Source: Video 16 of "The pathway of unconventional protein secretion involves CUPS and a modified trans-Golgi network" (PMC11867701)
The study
The authors starve budding yeast in 2% potassium acetate, which triggers secretion of proteins that lack a signal sequence, and use mutants, secretion assays and live imaging to study the membranes involved. Earlier work had named the larger Grh1-marked structures that form in starvation CUPS (compartments for unconventional protein secretion).

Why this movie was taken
It is one of a set imaging Grh1 together with a second membrane marker early in starvation. Live cells were starved for 1 h and imaged by super-resolution confocal live imaging microscopy (SCLIM), with deconvolved 3D stacks. Magenta is Grh1-2xmCherry, a Golgi/ER exit site protein that marks CUPS in starvation. Green is GFP-Snc2, a v-SNARE (membrane fusion protein) of post-Golgi membranes. Single panel, 3D view with X and Y axes marked. Frames are 10 s apart, played at 20× speed; no clock is printed. One grid unit is 0.528 µm. Cell outlines are not labelled.

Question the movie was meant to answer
What do the Snc2-labelled and Grh1-labelled structures look like in starved cells, and how are they positioned relative to each other over time?

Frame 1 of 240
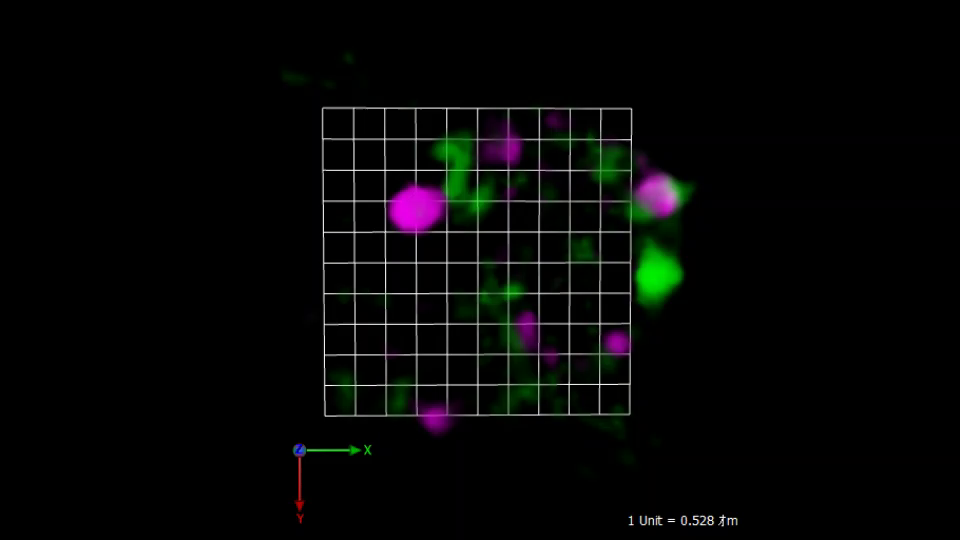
In this starved budding yeast, two ends of the secretory pathway are being watched together. Grh1, the yeast GRASP protein, normally sits at ER exit sites and the early Golgi. Snc2 is the v-SNARE that lets post-Golgi vesicles fuse with the plasma membrane, and endocytosis then returns it through endosomes and late Golgi. In growing cells these markers should occupy largely separate membranes. Potassium acetate starvation triggers export of proteins lacking a signal sequence, and earlier work linked this to enlarged Grh1 compartments, CUPS. The movie asks whether Snc2 membranes associate with them, and whether any contact lasts.

After 1 h of starvation, Grh1 is already gathered into a few large bodies, the biggest a rounded one about 0.9 µm across, alongside smaller spots. Snc2 marks more varied membranes: a bent tubule ending against that largest Grh1 body, faint scattered patches, and a compact mass about 1 µm long with no evident Grh1. Another large Grh1 body has Snc2 along its flanks and partly overlapping it, though overlap in this 3D view could reflect stacking in depth. The markers therefore look mostly distinct but often adjacent. One frame cannot separate stable attachment from chance crowding in a small cell.

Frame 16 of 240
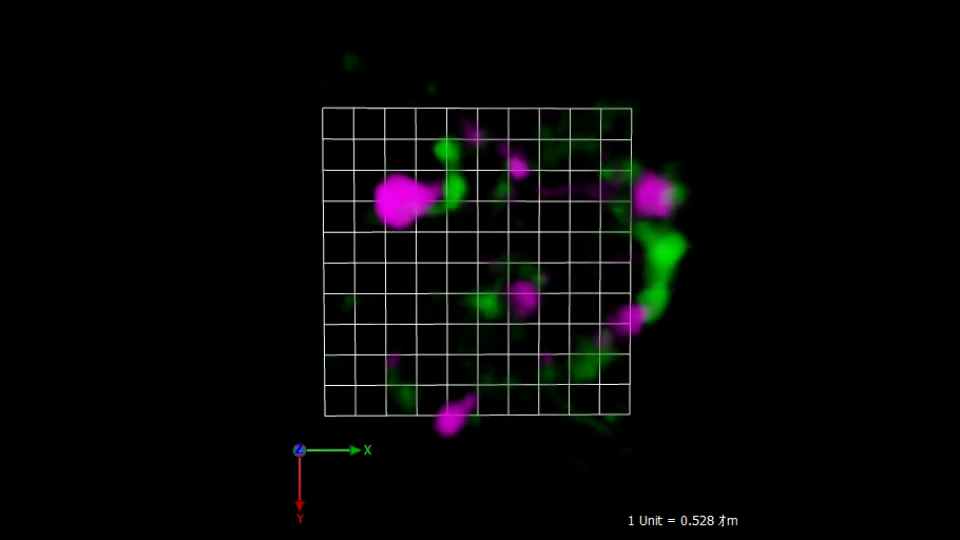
The Snc2 membranes are remodelling quickly while the large Grh1 bodies stay recognisable, so these look like two distinct but closely apposed compartments. The compact Snc2 mass has drawn out into a curved tubule about 1.6 µm long. One end now lies near the large Grh1 body above it, and the other touches a smaller Grh1 body that appears to have shifted about 0.5 µm. The bent Snc2 tubule persists beside the largest Grh1 body but has become two swellings with a thin join, and that Grh1 body now extends a blunt protrusion toward it, so Grh1 membranes deform too. On the other large body, overlap has shrunk to one edge, which favours adjacency over a fully mixed membrane.

Tubulation by an endosomal or late-Golgi membrane could produce the Snc2 shapes, though rotation in depth might contribute. The 20× playback suggests only about 10 s has passed, too brief to establish stable tethering; no fusion or cargo transfer is shown.

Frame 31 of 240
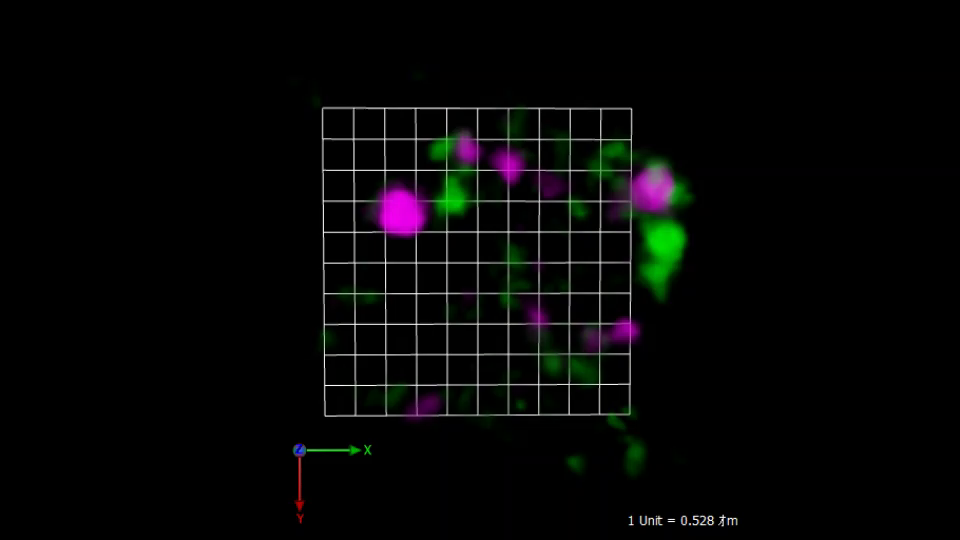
Contacts between Snc2 and Grh1 membranes are being made and lost within one short step, probably again about 10 s, while the larger Grh1 bodies persist. The largest Grh1 body has withdrawn its protrusion and rounded up to about 0.8 µm, leaving a narrow gap beside the Snc2 membrane it had touched. That Snc2 membrane keeps its two swellings, but their join is fainter, and a smaller Grh1 body now sits against the upper one.

The long Snc2 tubule has shortened into a thicker wedge. It stays close to the large Grh1 body above but has separated by roughly 0.4 µm from the smaller one below, so that contact was brief. Snc2 overlap on the large body has spread from its edge toward its top, which could be membrane wrapping around it or crossing it in depth.

This favours dynamic apposition over fixed attachment. Tubule retraction or fission could explain the Snc2 changes, but neither is resolved.

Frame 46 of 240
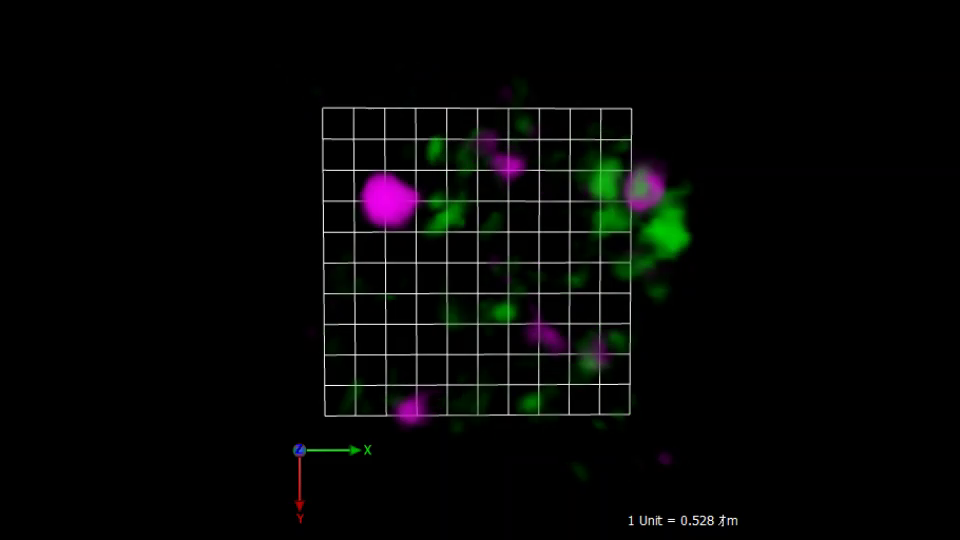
Snc2 membranes are now gathering around the right-hand large Grh1 body, while the Snc2 membrane near the largest Grh1 body breaks into smaller pieces. At the right-hand body, the former wedge has become an irregular mass against its lower flank, new or brighter Snc2 patches lie on the opposite side, and smaller pieces trail below. Grh1 now forms a rim around a central Snc2 signal. That could be a cup or ring of Grh1 membrane holding Snc2 membrane, or Snc2 lying above or below it in depth.

The largest Grh1 body has shifted about 0.3 µm and again points a blunt tip toward its Snc2 neighbour, across a gap of roughly 0.2 µm. That neighbour's two swellings have separated, and the lower one is now a spot plus an angled tubule, consistent with fission though no cut is resolved. The small Grh1 body no longer touches the upper swelling. Proximity thus outlasts individual contacts, at least at the two largest Grh1 bodies.

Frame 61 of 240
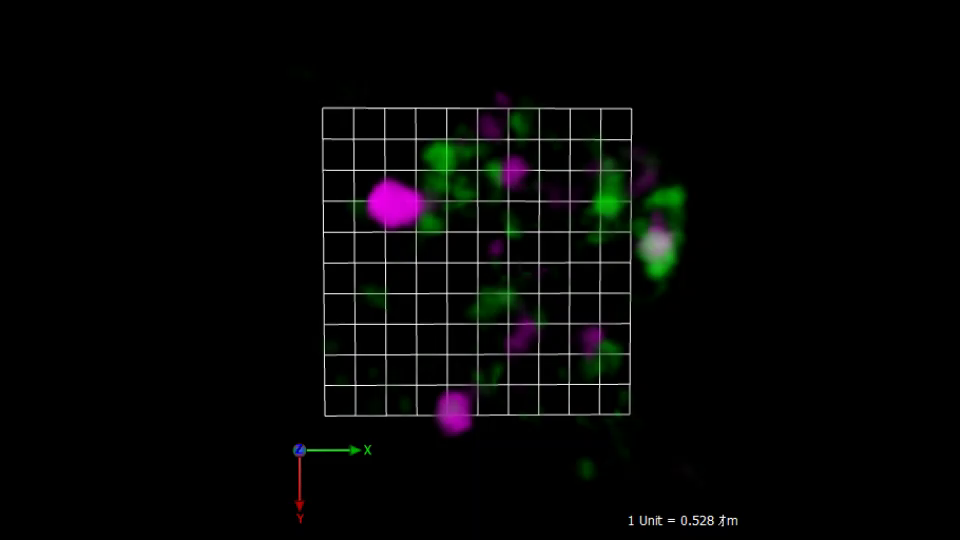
Snc2 membranes on the right now surround a Grh1 body, the closest association so far. The compact Snc2 mass has opened into a cap, a thin flank and a thick base around a Grh1 body about 0.6 µm across, where both signals are strong. This could be Snc2 membrane enfolding Grh1 membrane, true mixing, or one lying over the other in depth. The rimmed Grh1 body above has faded to a weak arc. It may have moved about 1 µm into the Snc2 mass, or dispersed while another Grh1 body arrived, so its continuity is less certain than my last note implied.

The largest Grh1 body barely moves, and its tip now reaches a small Snc2 piece, while the rest of that neighbour has reorganised into a lobed cluster above. Two smaller Grh1 bodies also have Snc2 against one side. Adjacency thus recurs at several sites as partners rearrange, probably over another 10 s, although crowding could contribute.

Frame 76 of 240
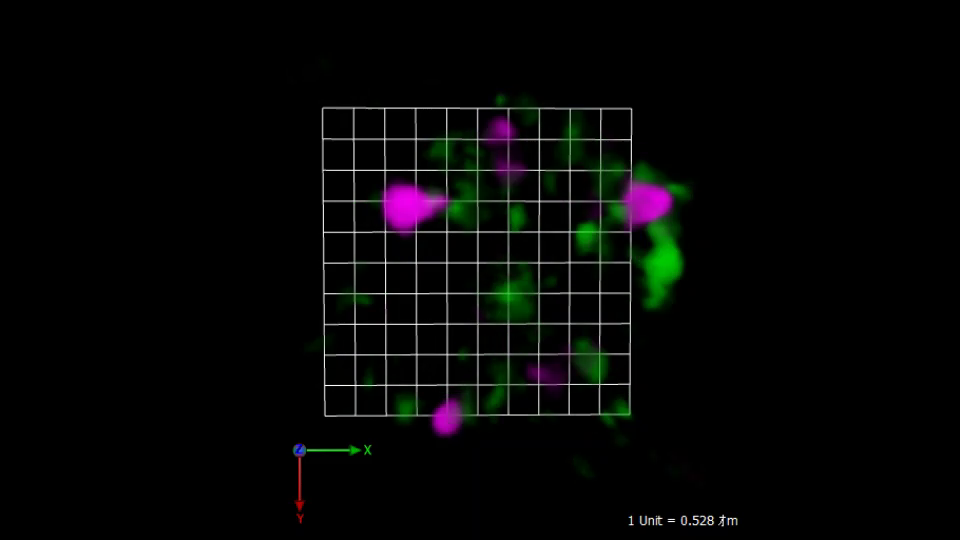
The Grh1 and Snc2 membranes on the right have resolved into separate, touching compartments, so the strong overlap seen last was not a lasting merger. A bright Grh1 body about 0.8 µm across now carries little Snc2 signal of its own, but Snc2 membranes border it above and on both sides. Below it, the main Snc2 mass has drawn out into an irregular tubule about 1.4 µm long, its narrow upper end meeting the Grh1 body. Either that body moved about 0.7 µm out of the Snc2 mass, or another brightened near the earlier faint arc; passing overlap in depth would also fit.

The largest Grh1 body has extended its tip into a tapered projection of roughly 0.5 µm that reaches a Snc2 cluster, with slight overlap along it. Tethering or pulling between membranes could shape it, but no force or transfer is shown. Smaller Grh1 bodies have moved, faded or lost their Snc2 neighbours, so the two large bodies give the more persistent evidence of association.

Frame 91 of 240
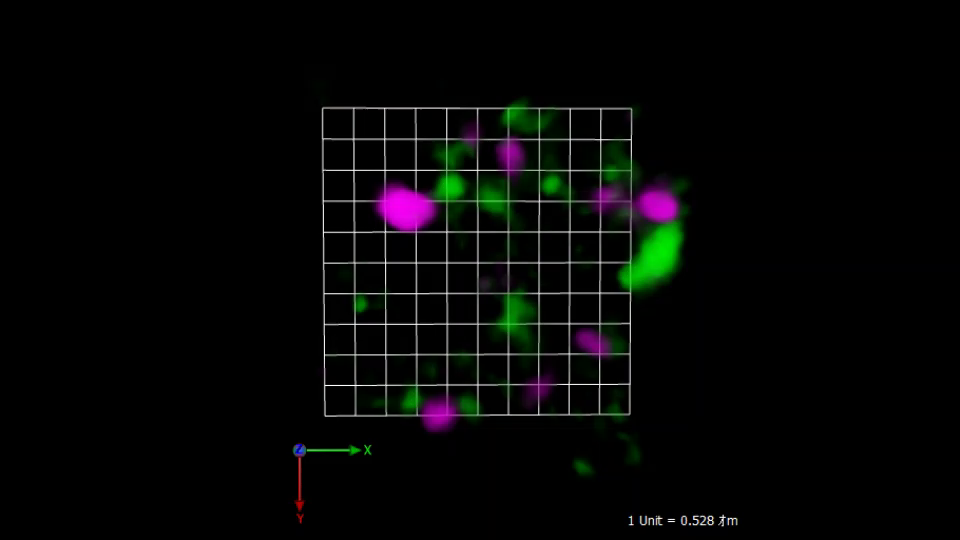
The Snc2 membrane on the right has consolidated into one smooth, curved tubule about 1.5 µm long, and its upper end still meets the underside of the Grh1 body. That contact has outlasted a clear change in shape, which favours tethering over chance more than earlier contacts did. The Grh1 body has shrunk to about 0.65 µm, and most Snc2 around its other sides has faded or left. A smaller Grh1 spot is now clearer beside it, with slight Snc2 overlap. It may have split off, but faint Grh1 was already nearby.

The largest Grh1 body has withdrawn its projection and become oval, yet a compact Snc2 spot now sits at its edge, so the projection is not needed for proximity. The lowest Grh1 body has Snc2 close by on both sides. Over roughly a minute, neither large Grh1 body has visibly converted into a Snc2 membrane, as simple Golgi-like maturation might predict, though maturation could be slower.

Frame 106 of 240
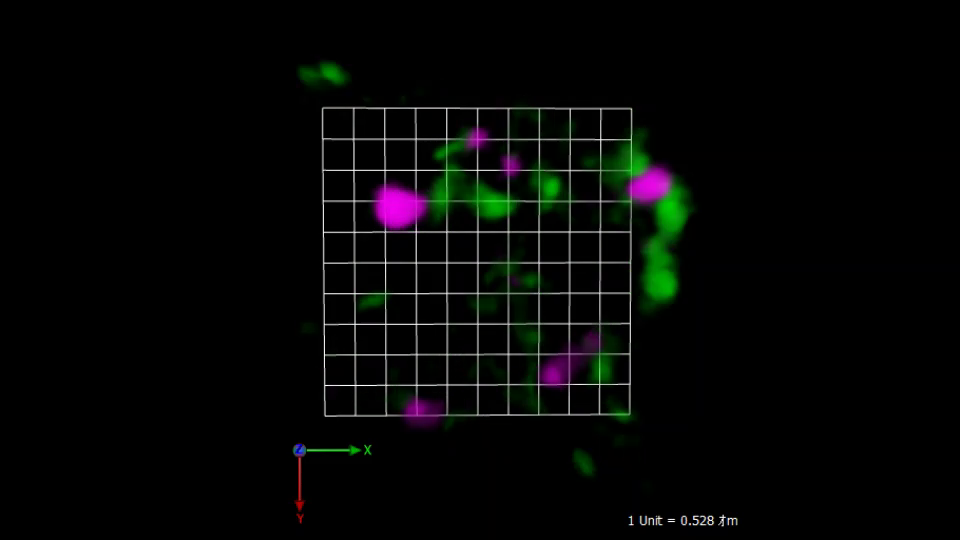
The Snc2 membrane on the right is remodelling while staying attached, or at least closely apposed, to its Grh1 partner, strengthening the case for tethering. The Grh1 body has moved about 0.4 µm, and the Snc2 membrane's upper end has advanced with it, now lying along the lower flank. The Snc2 tubule has lengthened to roughly 2 µm and narrowed into two lobes. Its neck suggests stretching or early fission, though a twist in depth could look similar. Another Snc2 patch has brightened against the opposite side, so the Grh1 body is now flanked by Snc2 on both sides. The small neighbouring Grh1 spot is gone; it may have fused with the body, dispersed or moved.

The largest Grh1 body remains rounded, but its compact Snc2 neighbour has spread into a fainter strip. Grh1 elsewhere is less stable: two small bodies at lower right have given way to one elongated, two-ended structure, perhaps by coalescing, while the lowest body has dimmed and lost most nearby Snc2.

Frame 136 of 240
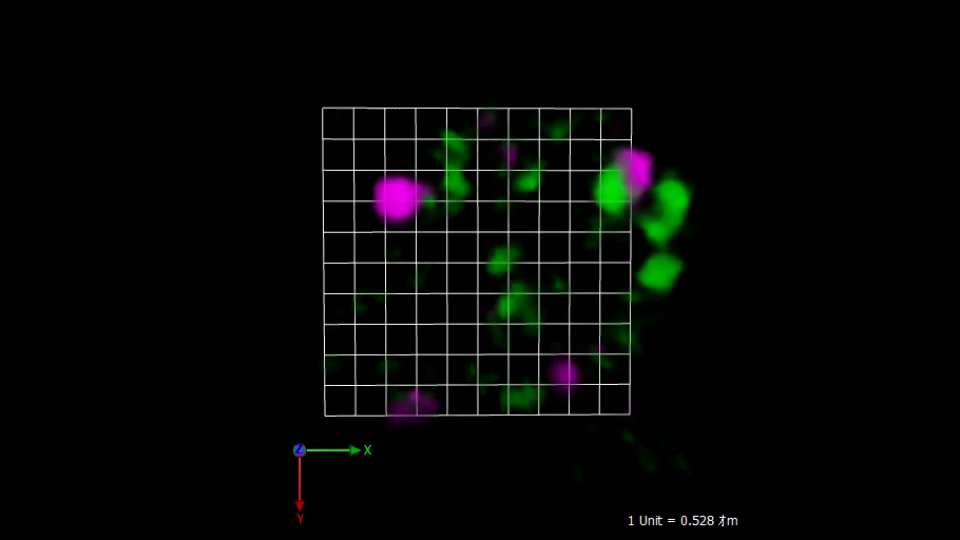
The right-hand Grh1 body has exchanged its closest Snc2 partner, which shows that even a contact kept through large shape changes is reversible. About 10 s earlier that contact was at its strongest: the Grh1 body broadened to roughly 0.8 µm and its outer edge overlapped the upper end of the long Snc2 tubule. Then the Snc2 patch on its inner side condensed into a bright oval about 0.9 µm long that now overlaps the Grh1 edge. The Grh1 body shifted about 0.3 µm toward that side, opening a gap of 0.1-0.2 µm from the tubule. My case for tethering to that tubule was therefore too strong; any tether was temporary.

The tubule first became beaded, then resolved into a hooked piece and a separate rounded body, with signal between them about a third of that in the pieces. This is the best evidence so far for Snc2 membrane fission, though a thin bridge could remain.

The largest Grh1 body barely moves and has put out a short tip meeting a small Snc2 spot. The elongated Grh1 structure has become one rounded body, consistent with coalescence or loss of its dimmer end; its Snc2 contact was brief.

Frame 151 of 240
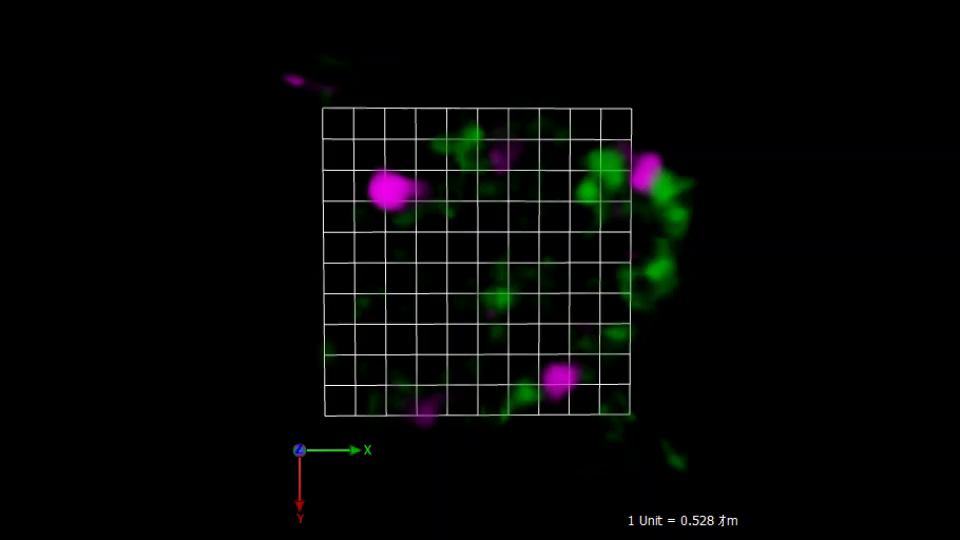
The right-hand Grh1 body has switched back to its earlier Snc2 partner, so contact here is re-formed as readily as it is lost. In probably 10 s it moved about 0.2 µm outward and now abuts the outer Snc2 membrane, with overlap confined to their boundary. The inner Snc2 oval has split into two lobes and lies across a narrow gap, with faint Grh1 left at its upper edge. Repeated return to the same neighbours favours transient tethering, though a crowded cell edge could also keep them close.

The two products of the Snc2 tubule remain almost separate, strengthening the case for fission. The upper one is beaded, while the lower has opened into a ring about 1 µm across with a dim centre, perhaps a curved cisterna, a bent tubule or an endosome-like compartment; no Grh1 is evident inside.

The tip of the largest Grh1 body has lengthened slightly, although the Snc2 spot that met it has gone and the nearest sizeable Snc2 membrane is now about 0.6 µm away. Contact with a bright Snc2 membrane therefore does not seem needed to maintain the tip. The lower-right Grh1 body has enlarged and brightened, perhaps by recruitment or fusion, with Snc2 again close by.

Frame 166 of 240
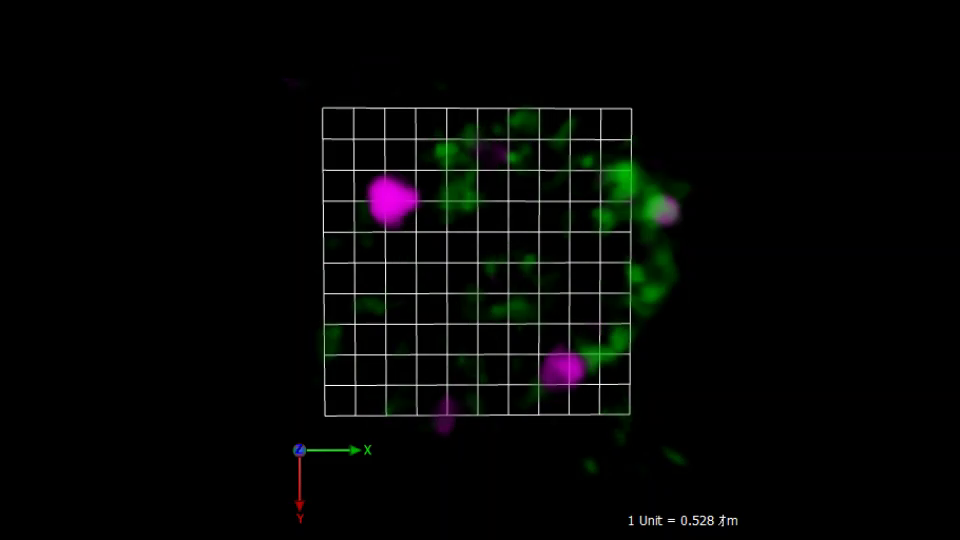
The right-hand Grh1 body again shares nearly all of its area with Snc2 while looking small and dim, the same combination seen at about 40 s. Conversion to a Snc2 membrane, fusion, or passing overlap in depth could each explain it, and the earlier episode proved temporary. If it is the same body, it moved about 0.75 µm in probably 10 s and shrank to roughly 0.45 µm, with Snc2 strongest over its inner half. It also lies as far out as any Grh1 signal has reached, so part of it could be outside the imaged volume.

The inner Snc2 membrane now reaches this site through a fainter sheet, and the beaded outer piece is no longer distinct. Faint Snc2 signal also leads down toward the ring, so the two products I took as fission may still be joined or have rejoined.

Two separate Snc2 patches have become an elongated membrane about 0.9 µm long abutting the lower-right Grh1 body, while its former Snc2 neighbour has gone. The largest Grh1 body has mostly reabsorbed its tip and has Snc2 0.3-0.4 µm away, showing that it persists without visible contact.

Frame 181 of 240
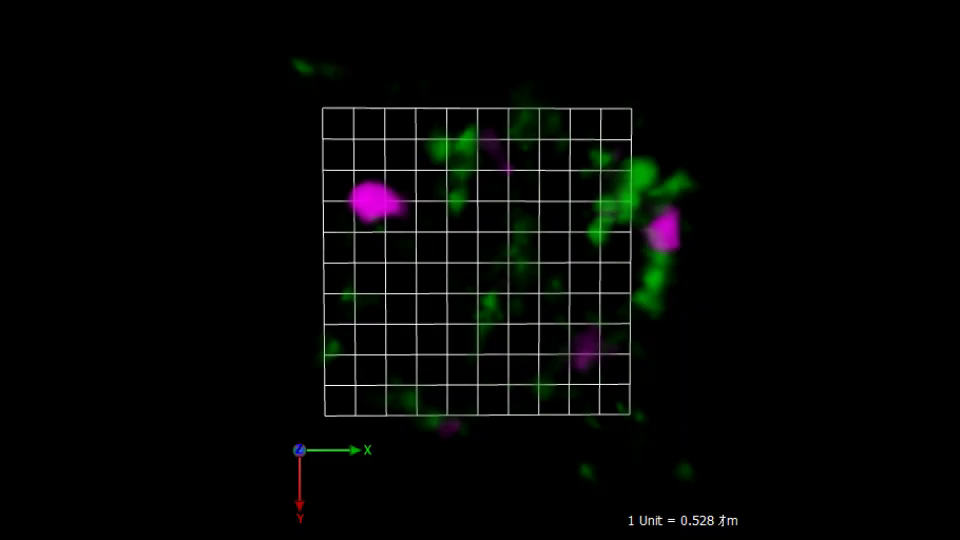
The right-hand Grh1 body has regained a mostly Snc2-free identity, so conversion or consumption is again unlikely: either the overlap was temporary, perhaps in depth, or another Grh1 body took its place. It is bright again and about 0.8 µm long, with Snc2 overlap only at its lower inner corner. Its flat outer side may be clipped by the imaged volume, so its true size is uncertain.

The Snc2 ring has opened or collapsed into a tubule about 1.1 µm long, whose upper end meets the underside of this body, restoring an arrangement seen repeatedly. The sheet that reached the site has withdrawn into a lobed inner mass across a narrow gap, and a separate Snc2 rod lies above.

The lower-right Grh1 body has dimmed sharply and lost its Snc2 partner. It shows no Snc2 gain, so dispersal or movement in depth fits better than maturation. The largest Grh1 body has moved about 0.25 µm away from its Snc2 neighbour, leaving a gap of at least 0.4 µm, yet it has drawn out again into a shape tapering toward that neighbour. The body's own movement thus helped open the gap, and the taper formed without visible contact.

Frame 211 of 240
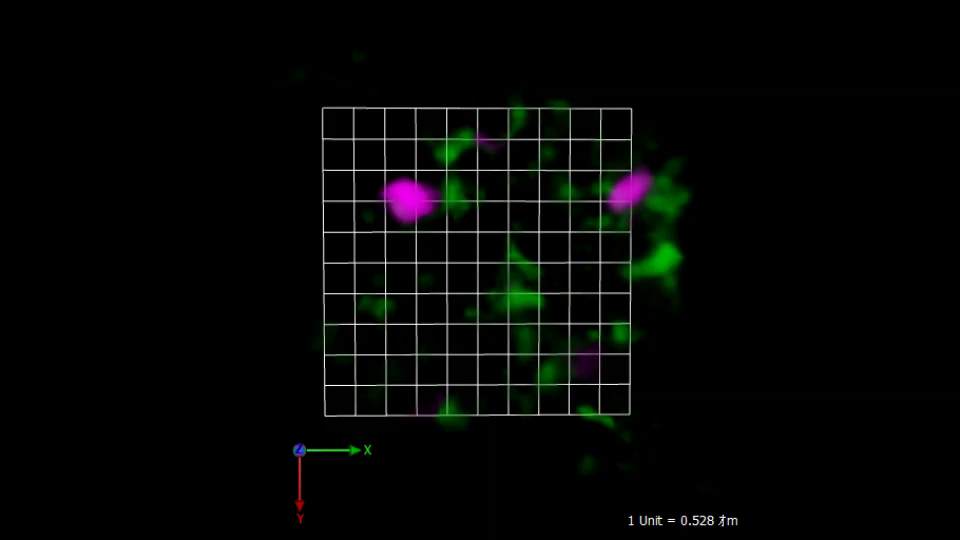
The largest Grh1 body has moved back to its Snc2 neighbour, showing that a Grh1 compartment can restore proximity by moving itself. Over the previous minute or so it had drifted about 0.55 µm away in small steps; it then returned about 0.5 µm in roughly 20 s, most of it (about 0.4 µm) in a single 10 s step, and narrowed the gap to about 0.15 µm. The Snc2 cluster first broadened toward it, then divided near its original place into an upper rod and a lower patch. The small Grh1 spot above did not follow, so a whole-cell shift is unlikely. Capture by a tether or constrained diffusion could each explain the return; this step is only about twice the body's usual one.

The right-hand Grh1 body, if the same one, moved about 0.9 µm inward and was briefly sandwiched as a 0.5 µm sphere between two large Snc2 masses. Both then broke up or dimmed, the inner one most, while Grh1 lengthened to about 0.85 µm with little Snc2 overlap. This argues further against conversion, though rotation in depth could affect apparent length. The lower-right Grh1 body gained and lost a touching Snc2 membrane and remains dim.

